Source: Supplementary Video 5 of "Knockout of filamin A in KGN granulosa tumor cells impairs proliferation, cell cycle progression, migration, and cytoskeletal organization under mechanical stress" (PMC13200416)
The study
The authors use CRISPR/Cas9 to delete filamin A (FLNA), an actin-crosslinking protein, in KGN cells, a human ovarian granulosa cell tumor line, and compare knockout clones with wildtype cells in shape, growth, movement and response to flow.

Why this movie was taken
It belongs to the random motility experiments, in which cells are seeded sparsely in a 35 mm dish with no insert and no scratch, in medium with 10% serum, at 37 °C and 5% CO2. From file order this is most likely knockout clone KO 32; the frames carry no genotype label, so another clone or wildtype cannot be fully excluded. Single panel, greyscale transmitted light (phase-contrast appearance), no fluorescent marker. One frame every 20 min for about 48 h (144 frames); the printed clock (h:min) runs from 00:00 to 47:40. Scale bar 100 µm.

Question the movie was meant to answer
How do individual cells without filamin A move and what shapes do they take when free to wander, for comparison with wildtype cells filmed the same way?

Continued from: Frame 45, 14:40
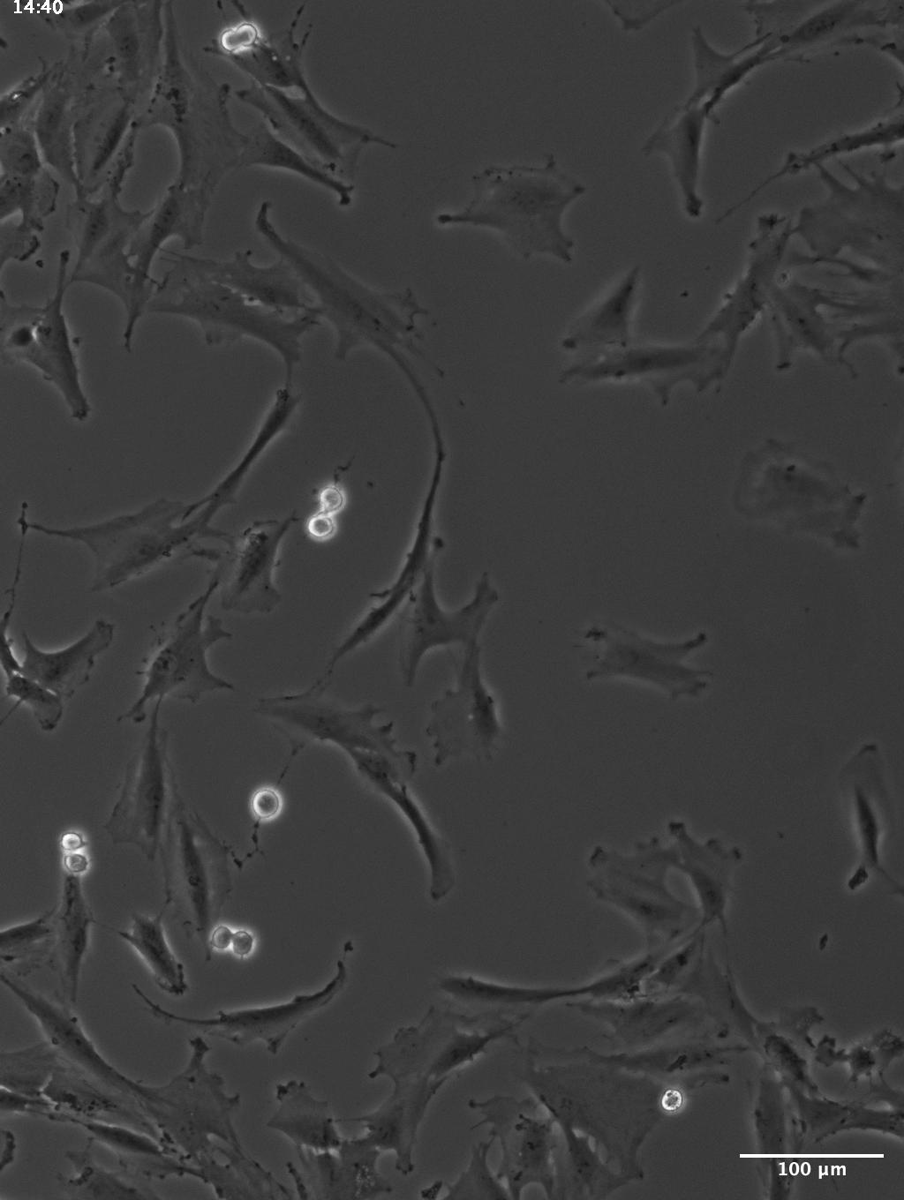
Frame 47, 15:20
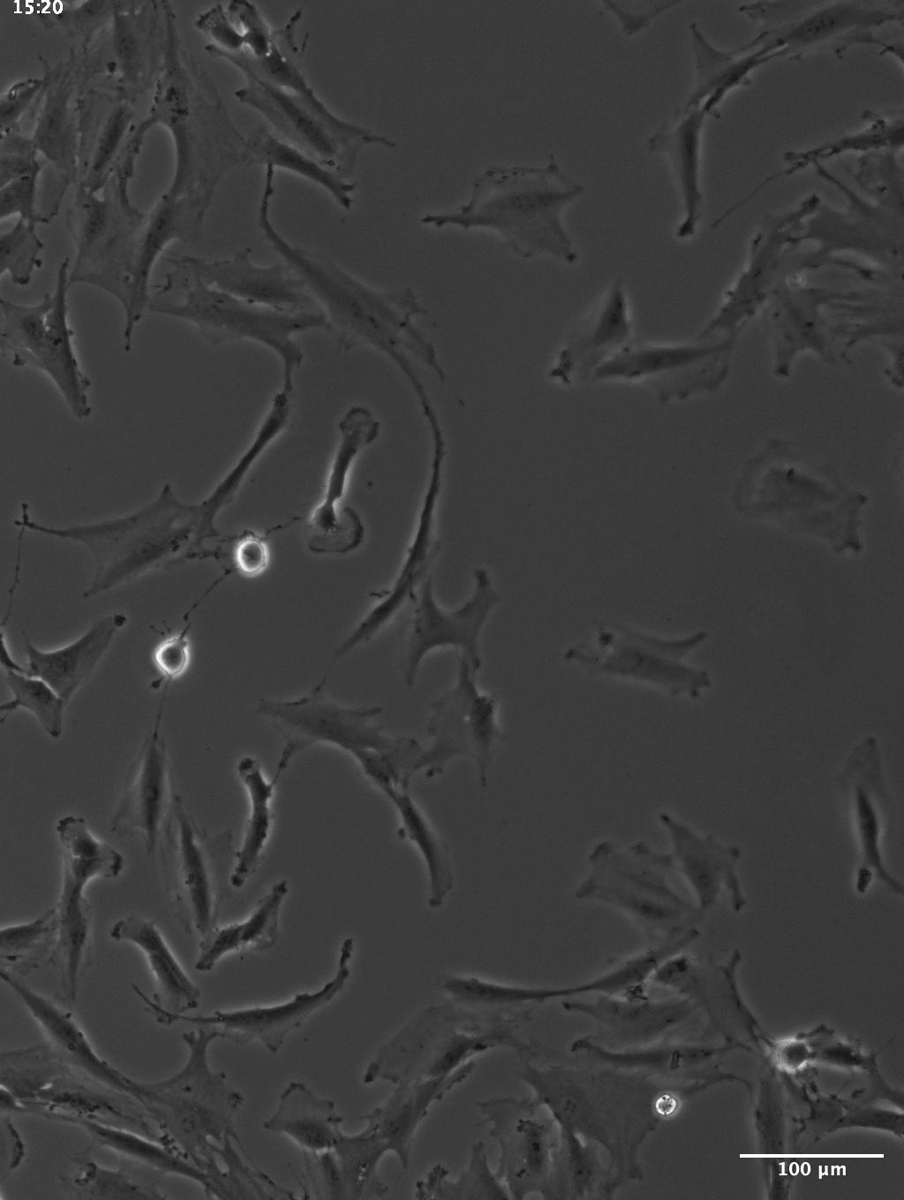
The division burst moves into respreading, and fresh adhesion seems to follow the old footprint. The three-cornered cell is a single sphere at 14:40, pinched into two lobes by 15:00 and a flattened, roughly 85 µm strip by 15:20. Its daughters lie along the line of their former beaded threads, supporting the idea that retraction fibers guide respreading here. The doublet beside the left-center group more than doubles in length, to about 90 µm, as each daughter sends a broad lamella away from its sister. This probably reflects Rac-driven protrusion returning at the outer poles while the midzone stays narrow. The other three doublets also flatten.

Meanwhile, two neighbors in the left-center group shrink together by 15:00 and are spheres at 15:20, still joined by a beaded thread. They are probably entering mitosis, with cell contacts reduced to threads. A cell beside the knobbed one at lower right also contracts and brightens, its fate unclear. Cells not dividing barely travel.

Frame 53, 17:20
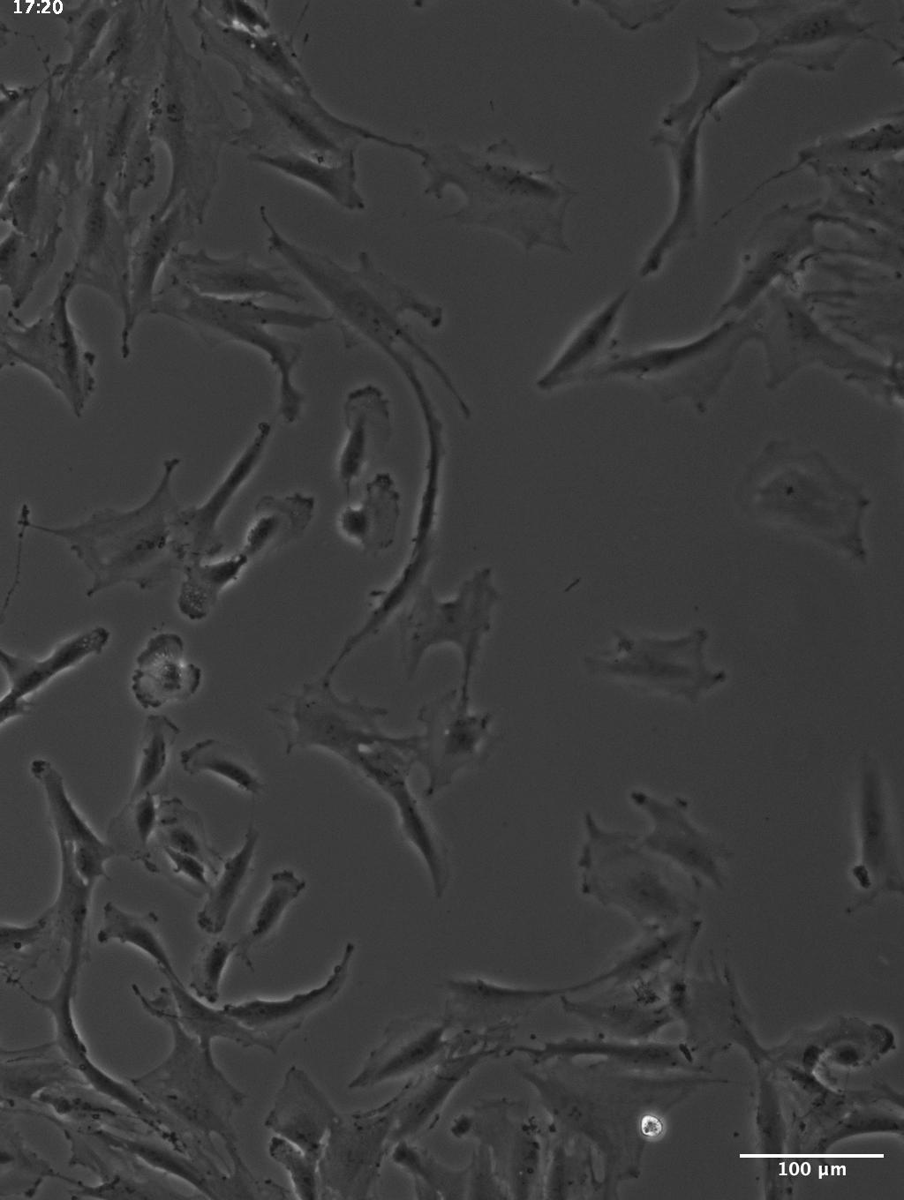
The division wave continues, and sister cells regain adhesion at very different speeds. Both linked spheres are two-lobed by 15:40, confirming mitosis. The upper pair is stretching apart by 16:00, but in the lower pair one daughter spreads a broad lamella by 16:20 while its sister stays round until after 16:40, flattening by 17:00 into a ruffled patch. That late daughter probably regained integrin grip slowly, perhaps because its partner occupied the nearby footprint.

Two neighboring spindles below round together by 15:40, still joined by threads. The upper cleaves by 16:00, the lower appears to cleave by 16:20, and their daughters are spread by 16:40. The left-border and lower-left cells also round, become lobed and respread. The uncertain lower-right cell becomes a knobbly doublet at 15:40, so it probably divided.

The three-cornered cell's probable daughters pull apart by 16:20, leaving a thin strand. Isolated cells still travel little, though the uppermost now touches a process from the upper-left cluster.

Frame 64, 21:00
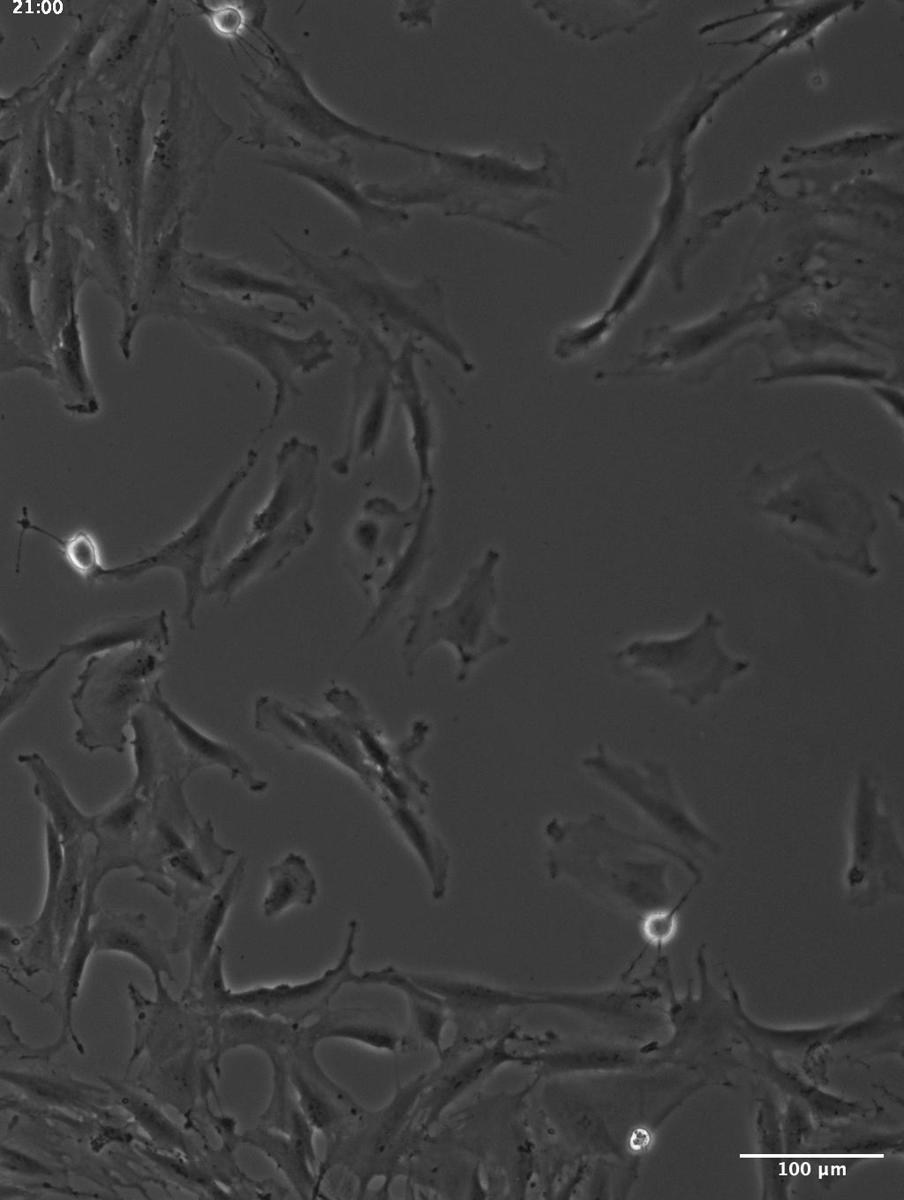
These cells keep dividing, and sister separation now shows clearly. The left-center pair that cleaved at 14:40 stays joined by fine threads from 18:40 to 20:00. The link is broken by 20:20, while the lower daughter flattens into a ruffled disc. It therefore lasted about five and a half hours, longer than the roughly four hours of the top sisters; whether it is a midbody bridge or a retraction fiber cannot be told here.

A lower-center cell is round on a stalk at 17:40 and two spreading daughters by 18:40. The cell below the central star-shaped neighbor contracts from 18:00, is a bright sphere hanging on a thread by 19:40 and respreads by 21:00 as what look like two knobbed daughters. The spindle at the upper-right junction is a sphere by 19:00 and one at the edge of the upper-left cluster is round by 19:20; both elongate again by 20:20, probably as new pairs. The large flat cell at the left stays spread until 20:20 but is a sphere between two tethers at 21:00; two other cells are also newly round, and all three are probably entering mitosis.

A left-center spindle links end to end with its upper neighbor at 18:40, then separates by 20:40. The isolated right-center cell shifts only about 20 µm.

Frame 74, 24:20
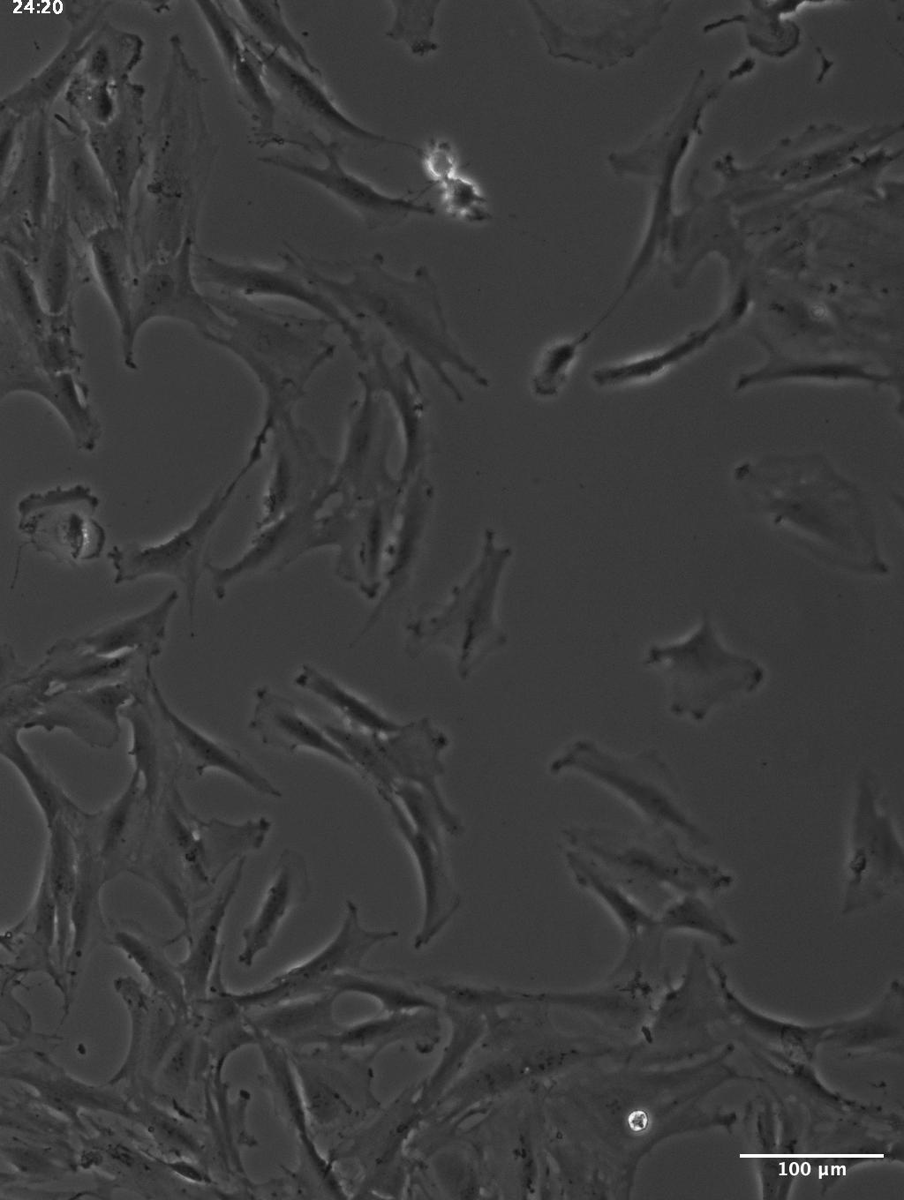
Division still dominates, and sisters again regain adhesion unequally. The large flat cell at the left, its tethers no longer visible by 21:40, stays round past 22:00. By 22:40 one daughter has spread a ruffled lamella while the other remains a sphere until at least 24:00, flattening beside it by 24:20. A second such lag suggests that integrin grip and protrusion recover independently in each daughter; whether filamin loss contributes is untested. The other two round cells also divide and respread.

New divisions follow at the upper right and in the upper-left cluster. The flat cell right of the upper spindles goes from spread at 23:40 to a knobbly, possibly blebbing doublet at 24:20. At the right junction, the lower cell draws away but stays on a thin thread, probably an unsevered sister bridge.

The cell below the upper-left cluster rejoins the left-center spindle it had just parted from, by 21:40, and the two stay joined along a taut, concave edge. Contacts are thus not always brief, and a broken one can re-form. The isolated right-hand cells barely travel.

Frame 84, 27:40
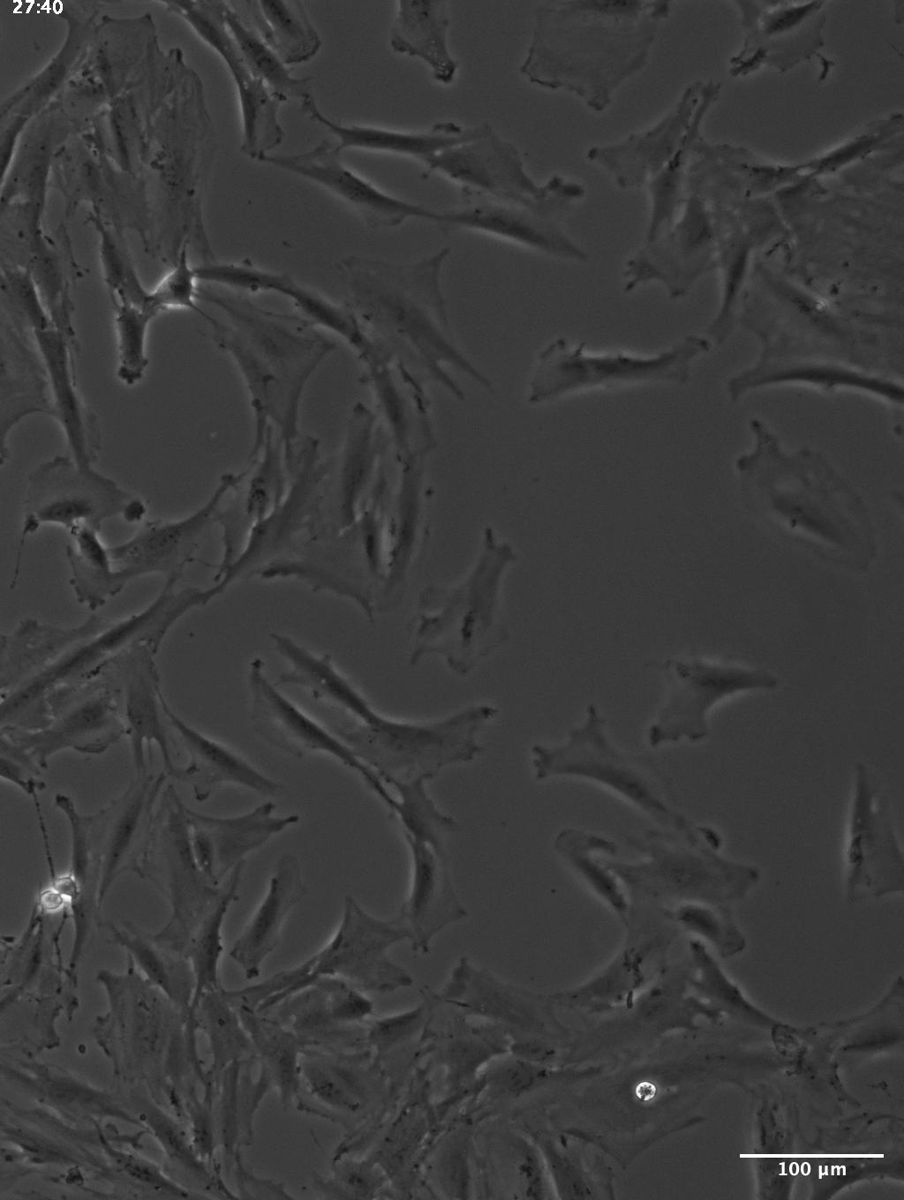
The cells keep cycling while contacts between groups multiply. The knobbly doublet beside the upper spindles flattens by 25:00, and its daughters are elongated by 26:40, confirming division. A top spindle is two-lobed at 25:20 and extended again by 26:00, and cells in the upper-left and upper-right clusters pass through similarly brief rounding. At lower left, a cell not round at 27:00 is two-lobed at 27:40, still strung to its old footprint by long threads, repeating the roughly 40-minute rounding and cleavage.

The cell forming the taut bridge below the upper-left cluster stays spread until 27:20, then shrinks to a bright body between stalks by 27:40, probably entering mitosis. Its neighbors barely recoil, which suggests their own adhesions carry most of the load. By 25:20, a separate end-to-end contact links the central group with the lower-left cluster.

The unequal sisters at left push fronts in opposite directions by 26:00, one up and one down, so late spreading did not stop the second from polarizing. Their bodies still touch afterward, so they have not yet separated. The isolated star-shaped cell redistributes its corners into a longer right arm, still with little travel.

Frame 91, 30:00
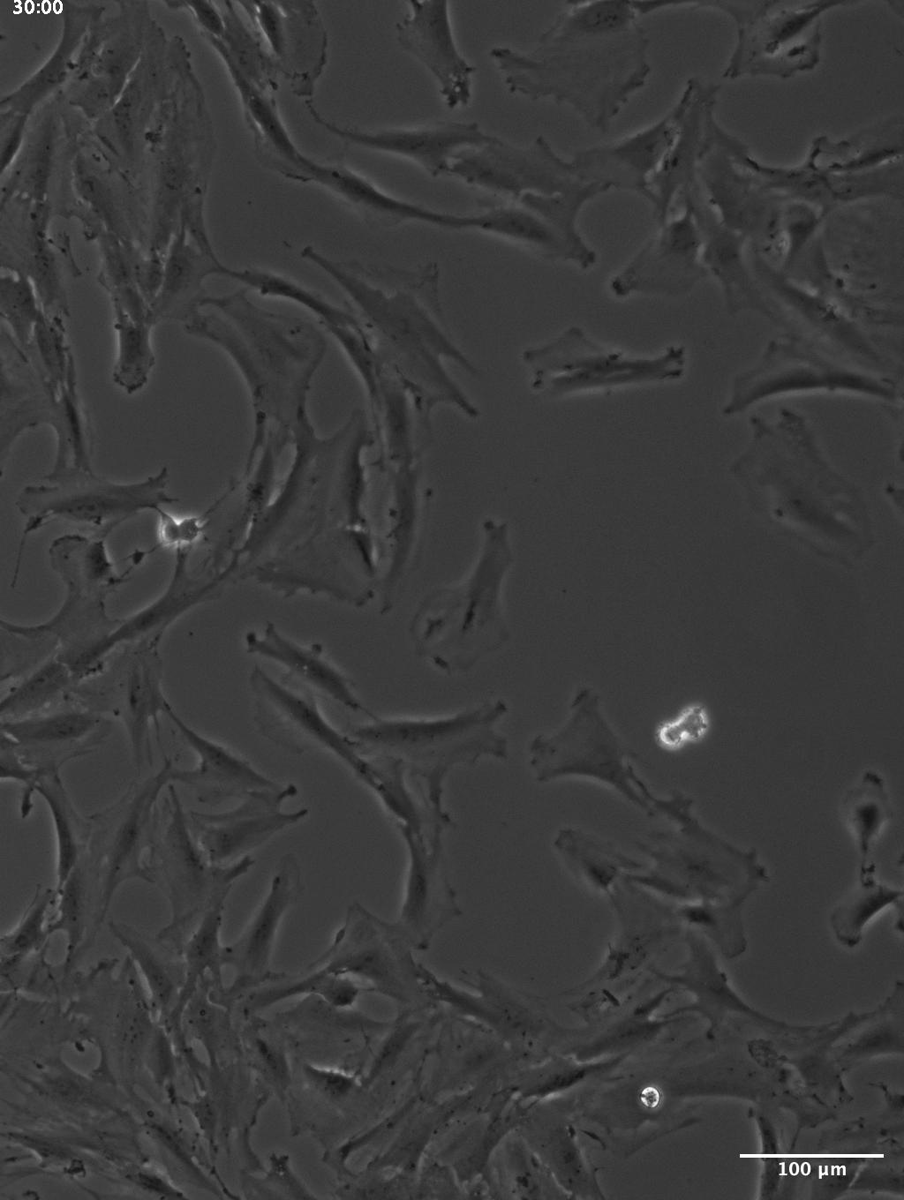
Isolation does not stop these cells from dividing, but the speed of mitotic shape change varies. The lone cell at lower right draws in its corners from 28:00, still has a flat skirt at 29:00, is a sphere at 29:20 and a knobbly doublet by 30:00, so the roughly 40-minute rounding and cleavage I described is not universal. Unlike many others, it shows no threads as a sphere, so it probably released most of its adhesions. The right-border cell goes faster: spread at 27:40, round by 28:00, two-lobed at 28:40. By 30:00 its daughters send fans away from each other but share a narrow, knobbed link, probably an unsevered bridge.

The bright bridging cell below the upper-left cluster is two bright bodies at 28:00 and reflattens by 28:40, so it divided quickly, and the link persists. The lower-left doublet also respreads, while a left-center cell contracts at 29:40 and is bright, perhaps cleaving, at 30:00.

The upper spindles now meet the upper-right cluster along a concave edge, adding another contact. The remaining isolated cells barely travel.

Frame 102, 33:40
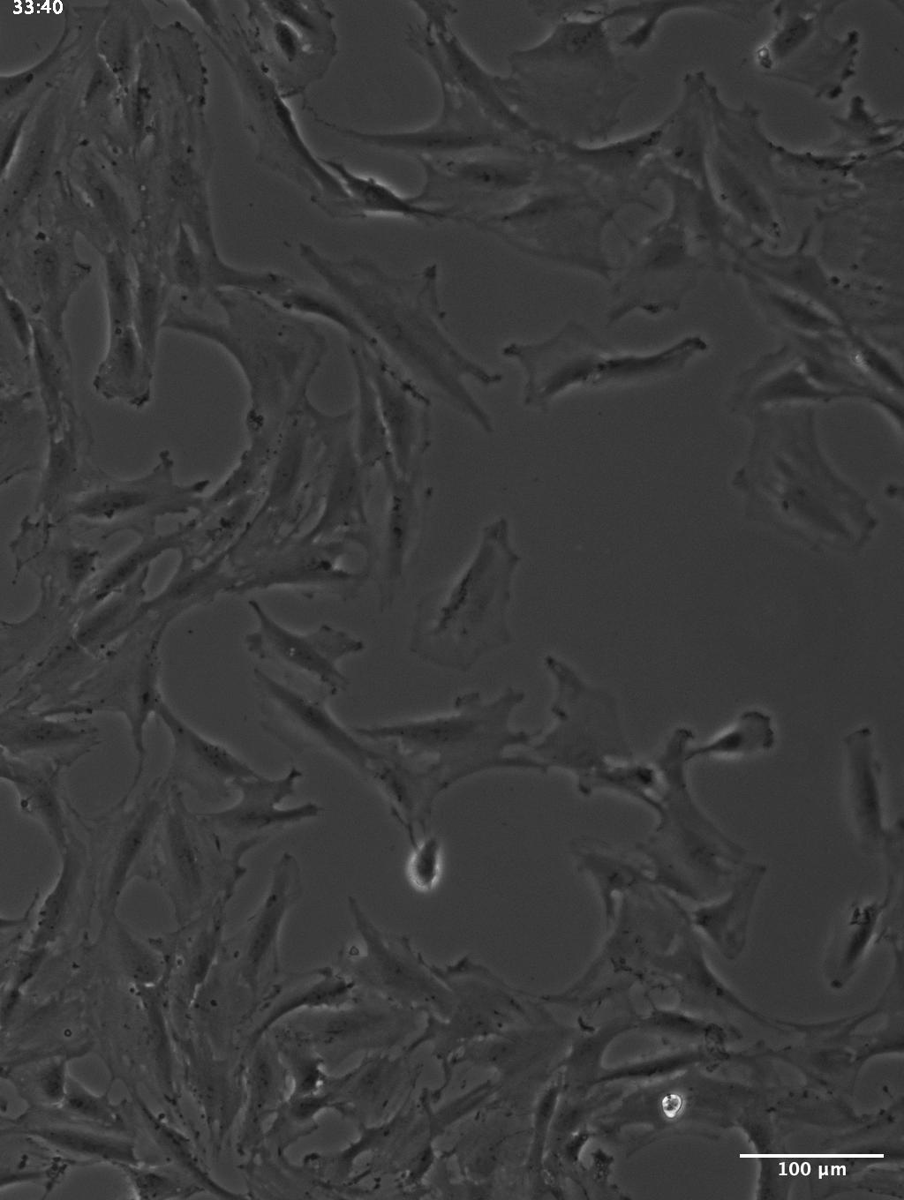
The divisions finish here, and their daughters help knit separate groups into a network. In the lone lower-right pair, one daughter seems to stay a sphere until 30:40 while knobbed edges spread beneath it; by 31:40 two daughters are splayed in a V. By 33:40 one has settled among the neighboring cells and the other reaches away from them, so division itself has ended this cell's isolation. The horizontal cell beside it also meets the central spread cell by 31:00. That contact lasts to 33:40 and draws out a smooth concave edge, which suggests shared tension through a stable junction.

The left-center cell is spread again by 30:40, supporting cleavage. In the lower cluster at 31:00, one cell is two-lobed while its neighbor is a sphere on radiating threads; both are flattening by 31:20, and another cell is two-lobed at 32:20. One at upper right is round at 31:20 and spread by 32:00.

Between 33:20 and 33:40 the downward spindle loses its lower contact and contracts upward into a bright body on thin stalks, probably entering mitosis. The right-center cell lengthens by roughly 30 µm at its two ends, still reshaping more than travelling.

